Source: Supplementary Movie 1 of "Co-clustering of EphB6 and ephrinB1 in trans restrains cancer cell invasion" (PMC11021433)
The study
The authors express fluorescently tagged EphB6, an Eph-family receptor whose kinase domain is inactive, and ephrinB1 in separate sublines of the human breast cancer line MDA-MB-231. They mix the two sublines and image them live to study how the two proteins behave where cells meet.

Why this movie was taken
It is part of the first description of the co-culture, with wild-type proteins. One subline expresses full-length EphB6 tagged with mNeonGreen (cyan); the other expresses full-length ephrinB1 with a HaloTag labelled with a far-red dye, probably 50 nM JF646 as in the matching figure (magenta). Overlap of cyan and magenta looks white. Expression is induced with doxycycline. Lattice light-sheet microscopy, maximum-intensity projections. The printed clock, read as h:min:s, runs from 00:00:00 to 02:59:53. Scale bar probably 10 µm, as in the matching figure. A box in the main view is shown enlarged at right in some frames.

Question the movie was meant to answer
Where are EphB6 and ephrinB1 found in the co-cultured cells, and does their distribution change over time?

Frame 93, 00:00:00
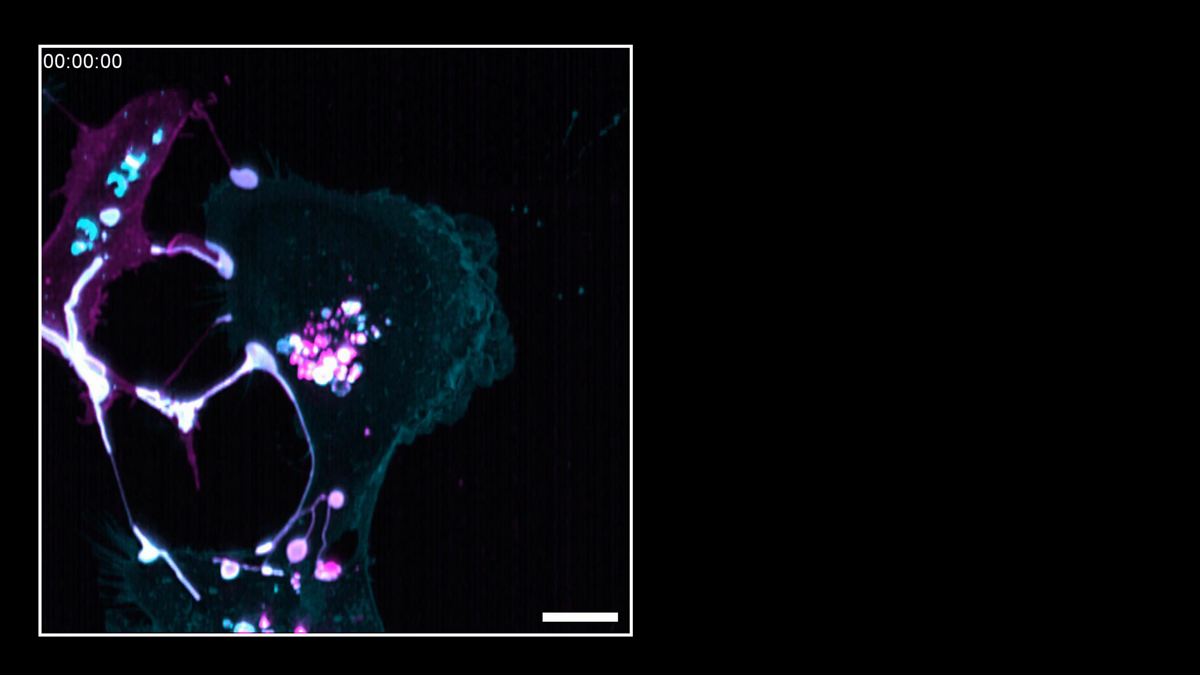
EphB6 and ephrinB1 are both membrane-anchored, so they can bind in trans only where one cell touches another. In other Eph-ephrin pairs, binding clusters both proteins, signals into both cells and often triggers repulsion. Because the complex ties the membranes together, separation requires cleavage or trans-endocytosis, in which one cell engulfs the complex with a piece of its neighbour's membrane; EphB2-ephrinB1 repulsion depends on it (PMC5836524). EphB6 has an inactive kinase domain, so the co-culture asks where this pair goes without the receptor's own catalysis.

The cells have clearly been interacting before the clock starts. EphB6 is spread thinly over a broad cell with a ruffled lamellipodium facing free space, and over a region below it, continuous in projection, that may be a second cell or a lobe of the same one (the lower EphB6 cell here). EphrinB1 lies diffusely over their neighbour. Both proteins are far more concentrated together in thick strands, thin bridges and bulbous ends linking the cells, as expected if binding traps them at contacts. The broad EphB6 cell also holds a cluster of vesicle-like bodies rich in ephrinB1, many carrying both proteins, while the ephrinB1 cell contains EphB6-rich bodies. Since each subline expresses only one tagged protein, this suggests transfer in both directions, probably by trans-endocytosis, although a projection cannot prove that every body is internal. Whether the strands feed these stores needs later frames.

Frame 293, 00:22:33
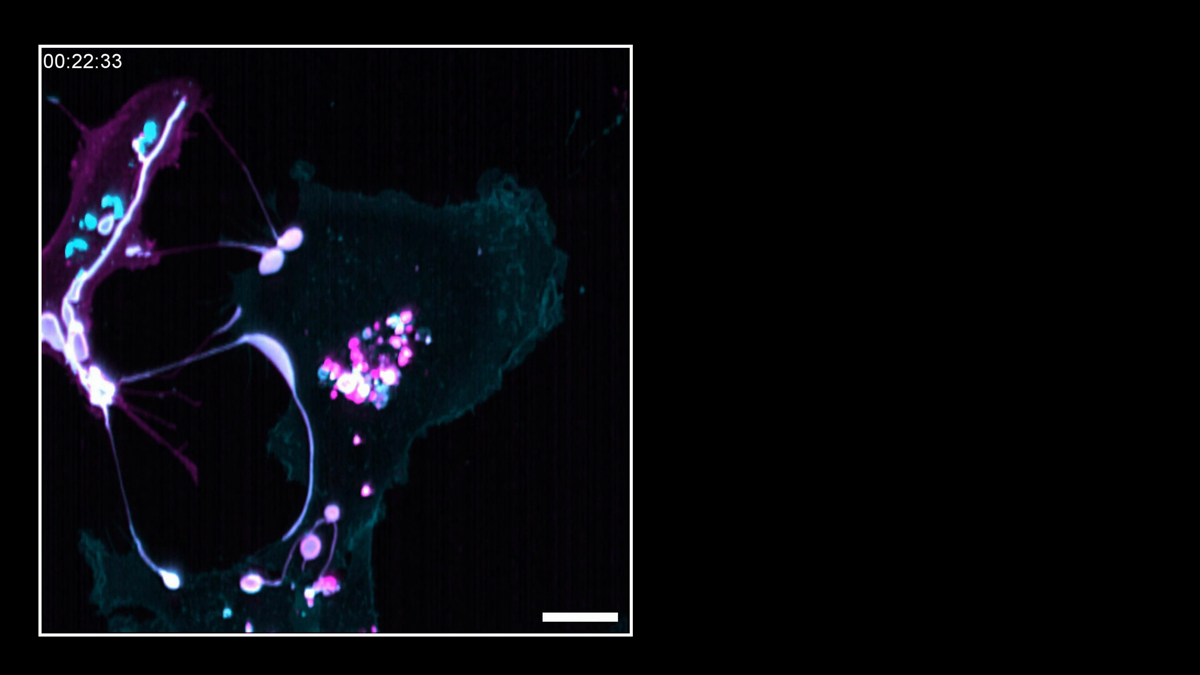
The cells are pulling apart without fully releasing each other. The broad EphB6 cell advances its lamellipodium by several micrometres, away from the ephrinB1 cell, and the bridges stretch while complex collects at their ends. The thick central bridge thins to a mainly ephrinB1-positive thread, its dense material gathering at the ephrinB1 cell; later the thread carries both proteins again. On the EphB6 side, one thick strand rounds into a bulb beside another, and the strand over the lower cell shortens to a bulb. Membrane tension and cell traction probably drive this, with persistent trans-binding resisting separation.

Meanwhile a double-positive strand extends about 20 µm along the ephrinB1 cell, mostly within the first 8 minutes. It could be an internal tubule of transferred membrane or a contact on the surface; the projection cannot distinguish them. The vesicle store travels with the EphB6 cell, but no bulb visibly detaches to join it, so transfer from these bridges remains undemonstrated.

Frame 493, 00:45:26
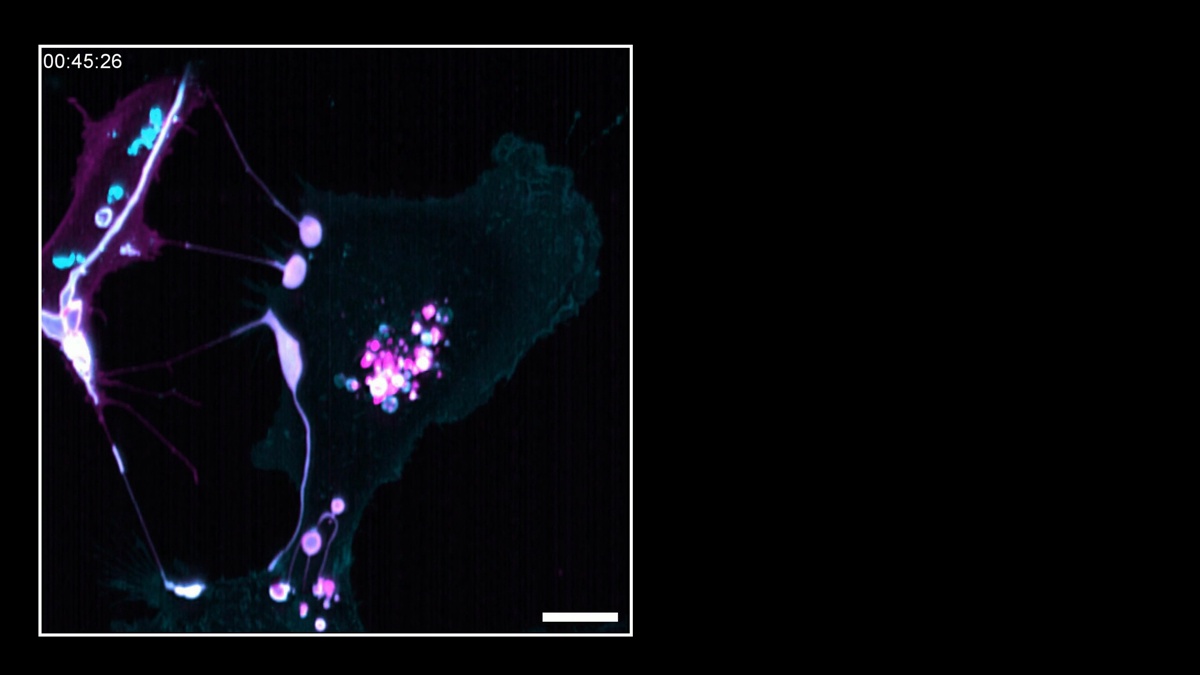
The EphB6 cell keeps crawling away, and most of the contact complex is drawn to its rear rather than released. Its front and vesicle store advance about 5 µm, while fine EphB6-positive retraction fibres mark its trailing edge. The paired bulbs separate, each on its own taut ephrinB1-rich thread, and the central crescent condenses into a spindle. Within about 8 minutes, the central bridge loses most of its EphB6 except near the spindle, leaving a faint ephrinB1 tether. EphB6 complex has probably flowed into the spindle as the ephrinB1 cell's membrane is pulled out.

On the lower EphB6 cell's bridge, one parcel of complex goes the other way: a short double-positive segment travels about 8 µm toward the ephrinB1 cell in the 2 minutes from 00:44. Retraction by its neighbour cannot explain movement in that direction, so the ephrinB1 cell is probably pulling it in.

No bulb enters the store, but ephrinB1-rich bodies repeatedly leave its edge toward the lower bulbs, go several micrometres and are back or gone within about a minute, as expected of motor-driven traffic both ways. The store's ephrinB1-rich look may partly reflect mNeonGreen dimming, so EphB6 there could be underestimated.

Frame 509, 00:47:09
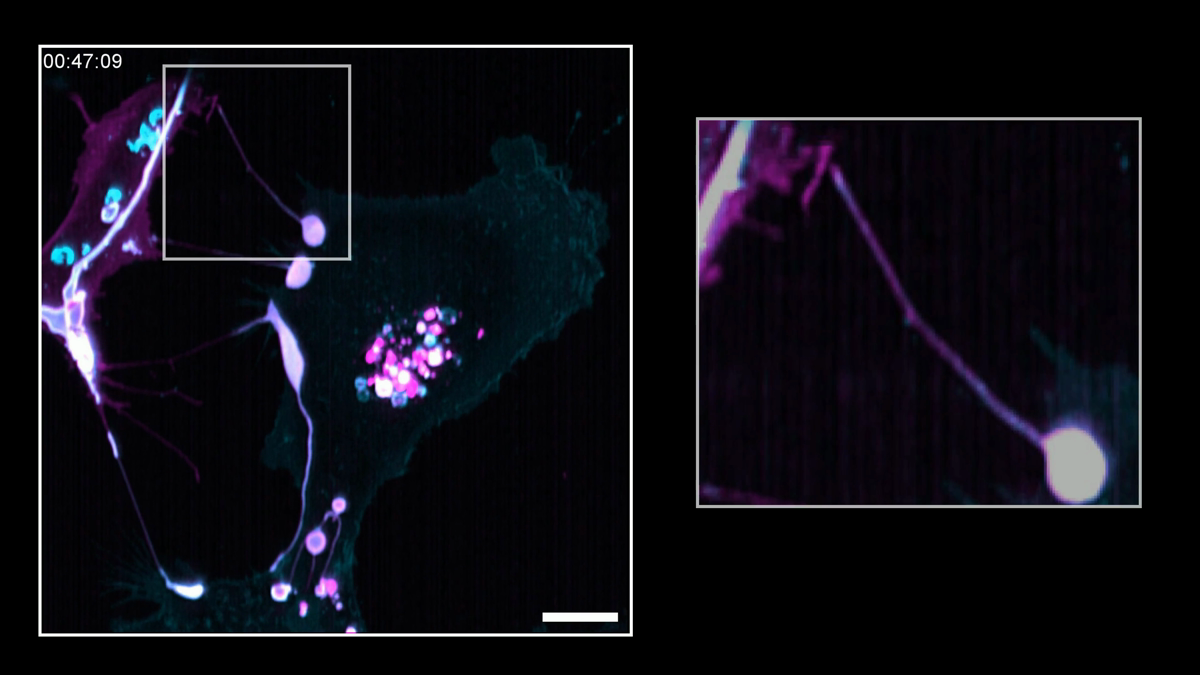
The EphB6-ephrinB1 bond is holding under the pull. The upper tether stays joined to the ephrinB1 cell through a narrow ephrinB1-positive protrusion, whose tip sprouts short side branches and ends the interval as a small fork, so that cell's edge is active around its hold on the thread. EphB6 runs along most of the thread and is strongest near the bulb on the EphB6 cell's rear; only the protrusion at the far end is ephrinB1-positive alone. The thread keeps a fixed bend at a stationary spot, so it is probably anchored to the substrate there.

On the lower tether, the double-positive parcel continues toward the ephrinB1 cell but slows to about 1 µm/min as it approaches, as though something resists its final entry.

Inside the EphB6 cell, a small ephrinB1-rich body appears just above the lower bulbs and, about 20 s later, a similar one lies beside the store, some 8 µm away. If it is the same body, its speed of about 0.4 µm/s suggests motor-driven transport along microtubules. The sparse sampling leaves its identity and source unproven.

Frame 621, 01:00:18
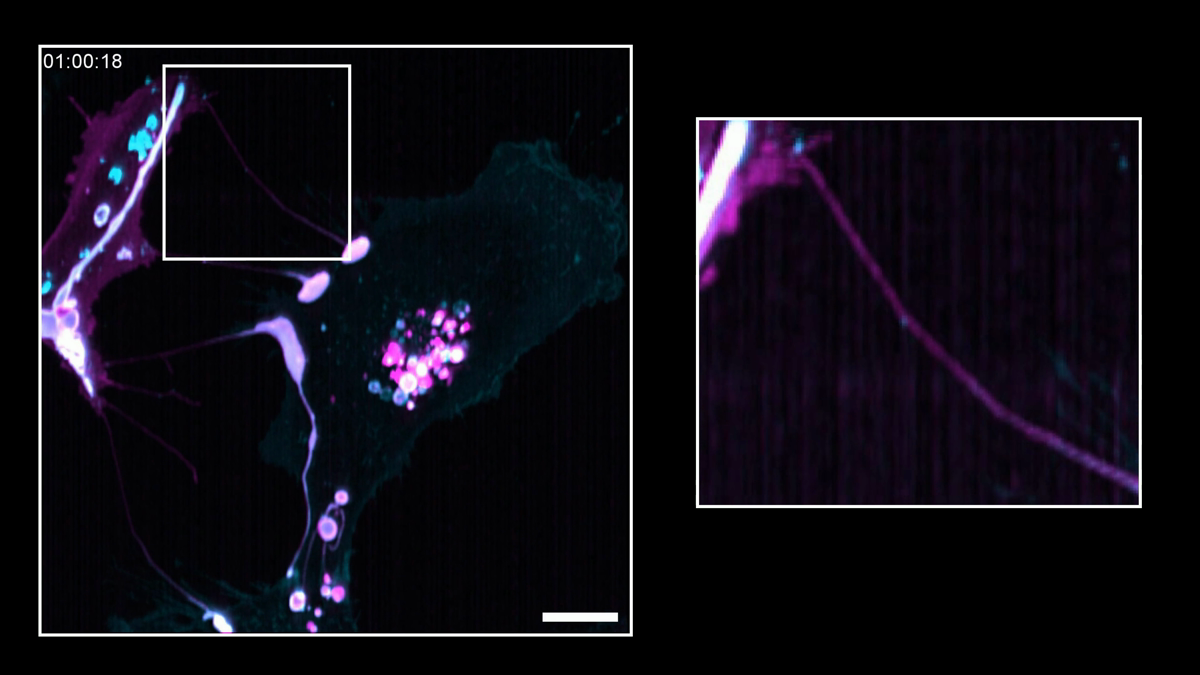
The ephrinB1 cell pulls two parcels of EphB6-ephrinB1 complex all the way to its edge while the EphB6 cell retreats. On the lower tether, the slowing parcel reaches the ephrinB1 cell and merges with the dense strand there by about 00:49:40. On the upper tether, the EphB6 cell's rear withdraws with its bulb by about 6 µm, and the EphB6-positive part of the thread retreats with it. Its front edge leaves a compact double-positive packet at the tether's bend at about 00:52; the packet then moves about 10 µm to the ephrinB1 cell's edge by 00:57. That is about 2.2 µm/min, within the 1–5 µm/min of actin retrograde flow, which carries bound virus along cell protrusions at this speed (PMC2518865). The exposed thread is mostly ephrinB1-positive, so the ephrinB1 cell probably supplies its membrane and the actin that drags the complex. Entry itself is not resolved.

In the EphB6 cell, an ephrinB1-rich body leaves the store, crosses about 11 µm in 20 s to touch the small upper bulb at about 00:52, then turns back and rejoins the store by about 00:55. Traffic on this route therefore runs both ways, and contact with a bulb need not mean that the body came from it.

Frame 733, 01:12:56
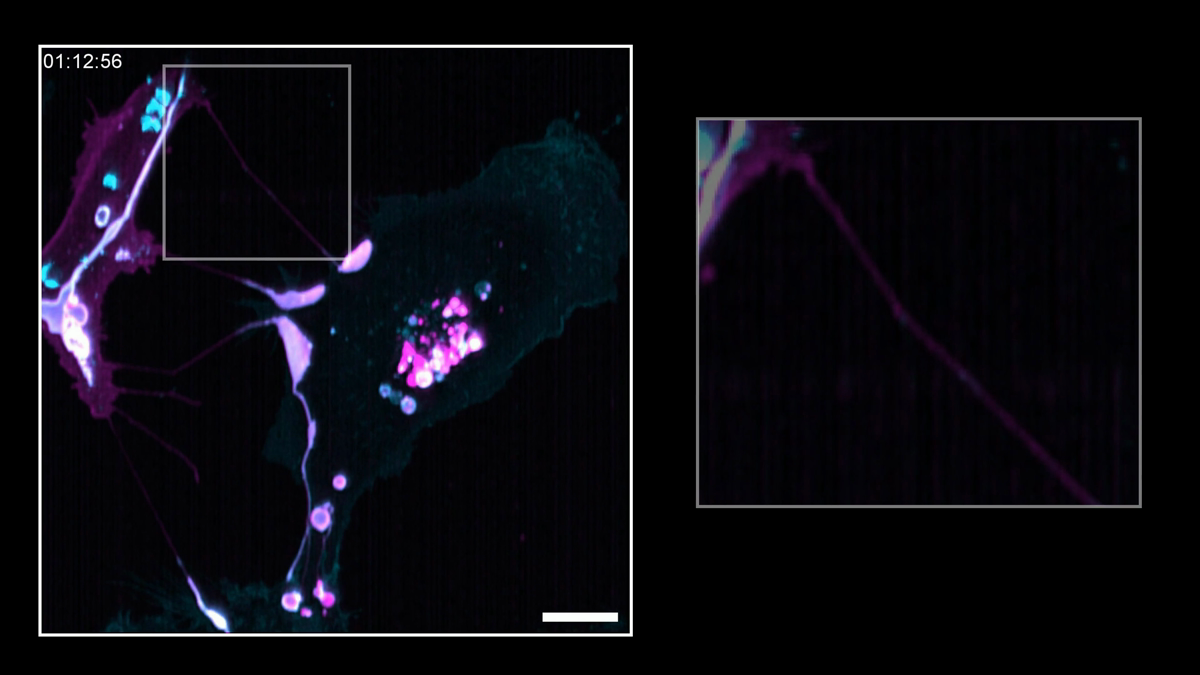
A bulb of EphB6-ephrinB1 complex comes free inside the EphB6 cell. The smaller upper bulb of the lower group, attached until then to a looped double-positive tubule, parts from the loop at about 01:08 and a gap opens between them, while the loop shrinks toward the larger bulb below. This is what scission of a contact tubule would look like, and the likely first step of uptake, although the projection cannot show whether the bulb is enclosed.

The front of the cell and its store advance a few micrometres, but its rear largely stalls, probably because the tethers still resist its pull. The upper rear bulb hardly advances, and the second is drawn into a spindle pointing back toward the ephrinB1 cell, among fine EphB6-positive fibres. By about 01:06 the upper tether's EphB6-side segment has straightened, yet its bend stays at a stationary EphB6-positive spot, probably a substrate anchor left by the retreating EphB6 cell. On the lower EphB6 cell's bridge, the complex lengthens into a wedge pointing along the tether, consistent with stretching.

An ephrinB1-rich body moves about 5 µm from the store toward the front between 01:04 and 01:09, then is no longer seen. No bulb enters the store yet.

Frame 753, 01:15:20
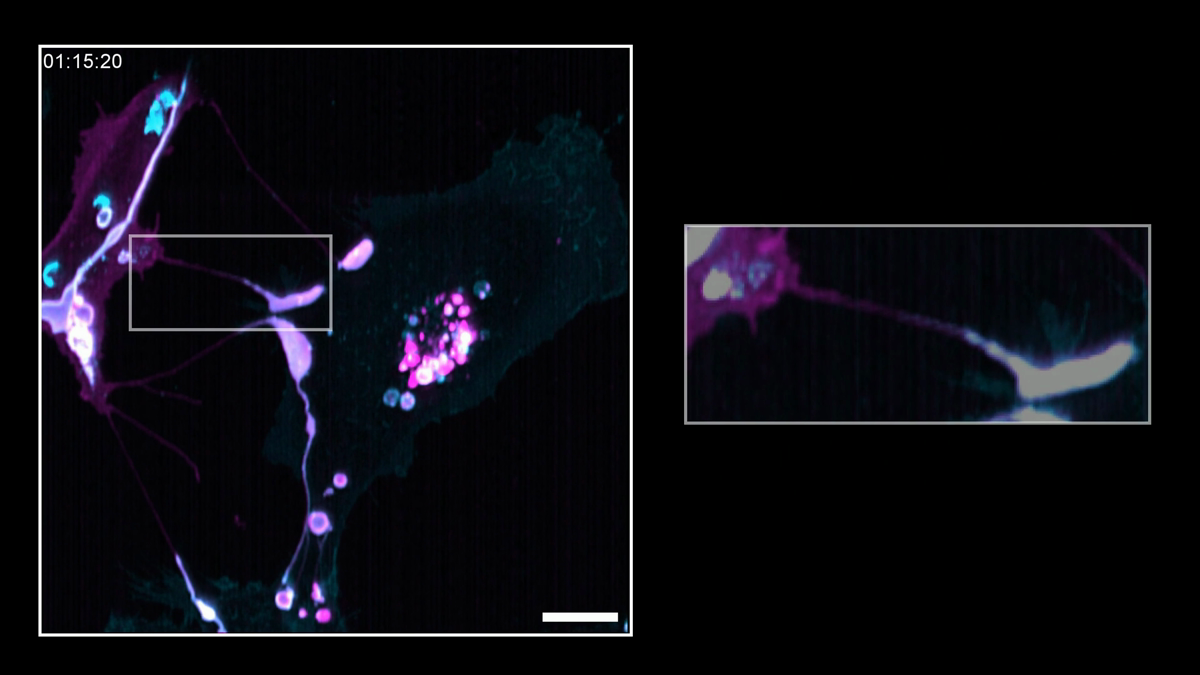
The second tether still joins the two cells: the enlarged view, probably with raised contrast, shows an unbroken link. The thread is mainly ephrinB1-positive where it leaves a spiky lobe of the ephrinB1 cell, and EphB6 appears with ephrinB1 only toward the EphB6 cell, brightest in the bulb. This repeats the upper tether's pattern and strengthens the idea that the ephrinB1 cell supplies membrane while trans-bound complex gathers at the EphB6 cell's rear. Both tethers barely move, so pull and resistance seem nearly balanced.

Behind the tether base, the ephrinB1 cell's lobe holds an EphB6-positive, ring-shaped body and a brighter one. They are plausibly transferred EphB6, but entry through this thread is not seen. Higher in that cell, an EphB6-rich body drifts about 3 µm over 2 min to lie against a double-positive ring, as a crescent. They may be docking, or merely overlapping in projection.

In the EphB6 cell, the loop that held the small bulb has broken up, leaving a short double-positive tubule piece beside the larger bulb, which fits scission of the contact tubules.

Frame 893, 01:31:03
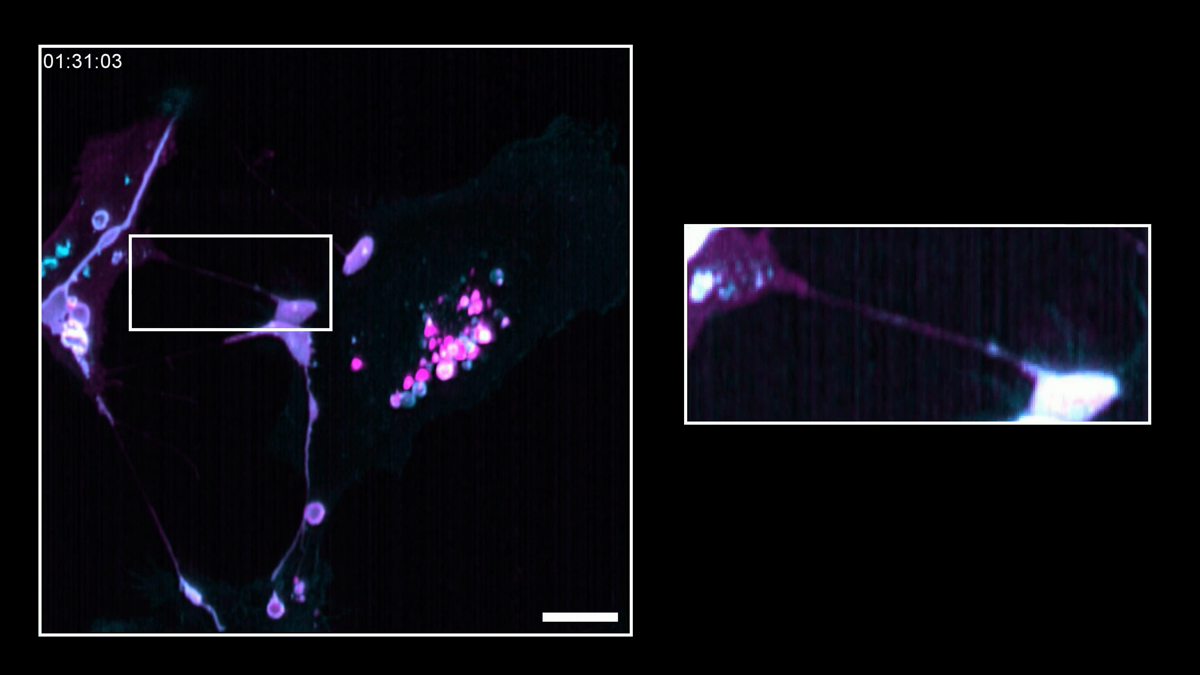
Complex now leaves the contact in both directions. Toward the EphB6 cell's interior, the small bulb that had come free drifts toward the store as a ring-shaped body, then crosses about 6 µm in 20 s at 01:29 and docks against the store by 01:30. This links a contact bulb directly to the vesicle store; the speed suggests a microtubule motor. An ephrinB1-rich body leaves the store's edge at the same time and goes about 9 µm to the rear strand, so this route carries traffic both ways.

Toward the ephrinB1 cell, a double-positive packet covers about 7 µm of the second tether in 6 minutes and reaches the cell edge by 01:22, where a spot lingers for some minutes. On the lower tether, the wedge draws out into a long double-positive stretch that leaves its bulb and slides about 16 µm in 11 minutes, arriving by about 01:30. Both paces, 1–1.5 µm/min, fit actin retrograde flow. A blunt double-positive stub grows from the lower bulb onto the third tether, probably complex being drawn out in the same way.

The second bulb shortens and comes to lie against the one below. Within the ephrinB1 cell, the large EphB6-rich body shrinks away and the crescent leaves its ring, by dispersal, fusion or degradation.

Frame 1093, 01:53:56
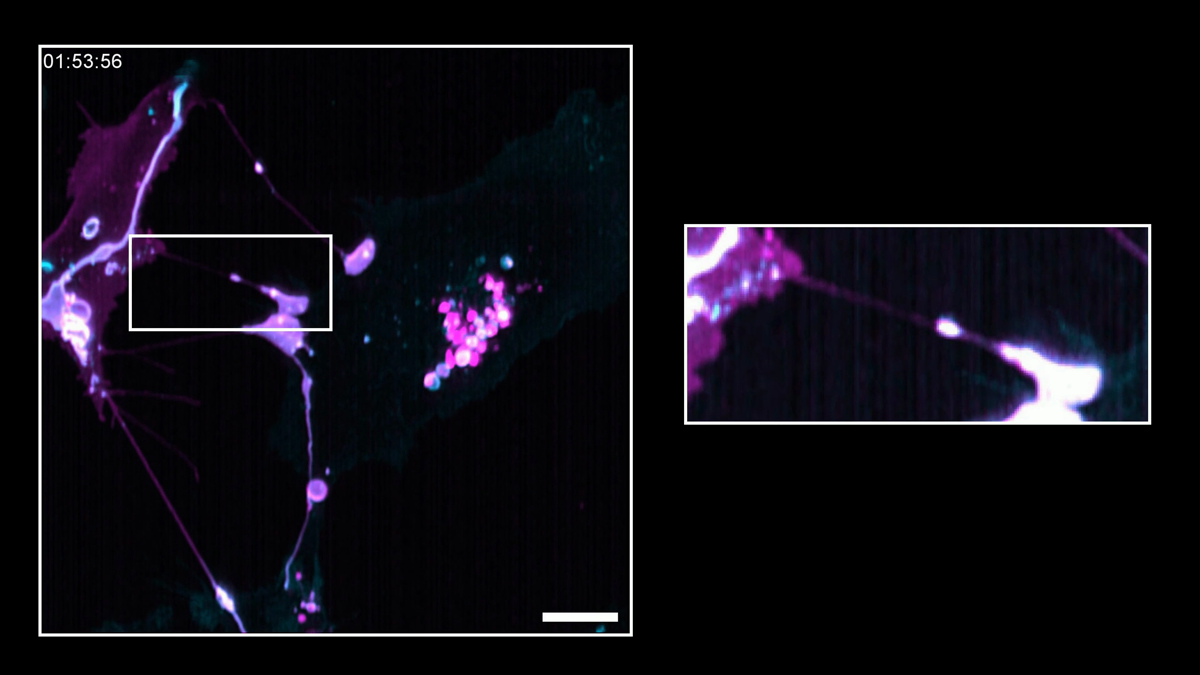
The ephrinB1 cell is reeling in discrete parcels of EphB6-ephrinB1 complex along all four tethers. On the third tether, the blunt stub pinches off the lower bulb at about 01:34 and becomes a packet that travels about 13 µm in 10 minutes, reaching the ephrinB1 cell by about 01:46. On the second, a packet separates from the bulb and travels about 9 µm in 11 minutes, reaching the cell's edge by 01:50; by 01:53:56 it has left the thread and another already sits near the bulb. A packet on the lower tether moves about 14 µm in 8 minutes and arrives by about 01:52, and one on the upper tether leaves its bulb and moves about 10 µm in the last 4 minutes. Steady paces of 0.8 to 2.6 µm/min suggest actin retrograde flow inside the ephrinB1 cell's protrusions, with EphB6 torn from its neighbour as cargo, though nothing here reports actin. Brighter double-positive spots in the ephrinB1 cell's lobe are consistent with uptake, which is not itself seen.

In the EphB6 cell, the ephrinB1-rich body beside the rear strand drifts back to the store by about 01:50.

Both signals brighten broadly at the end, probably an imaging change, so the clearer threads need not mean new protein.

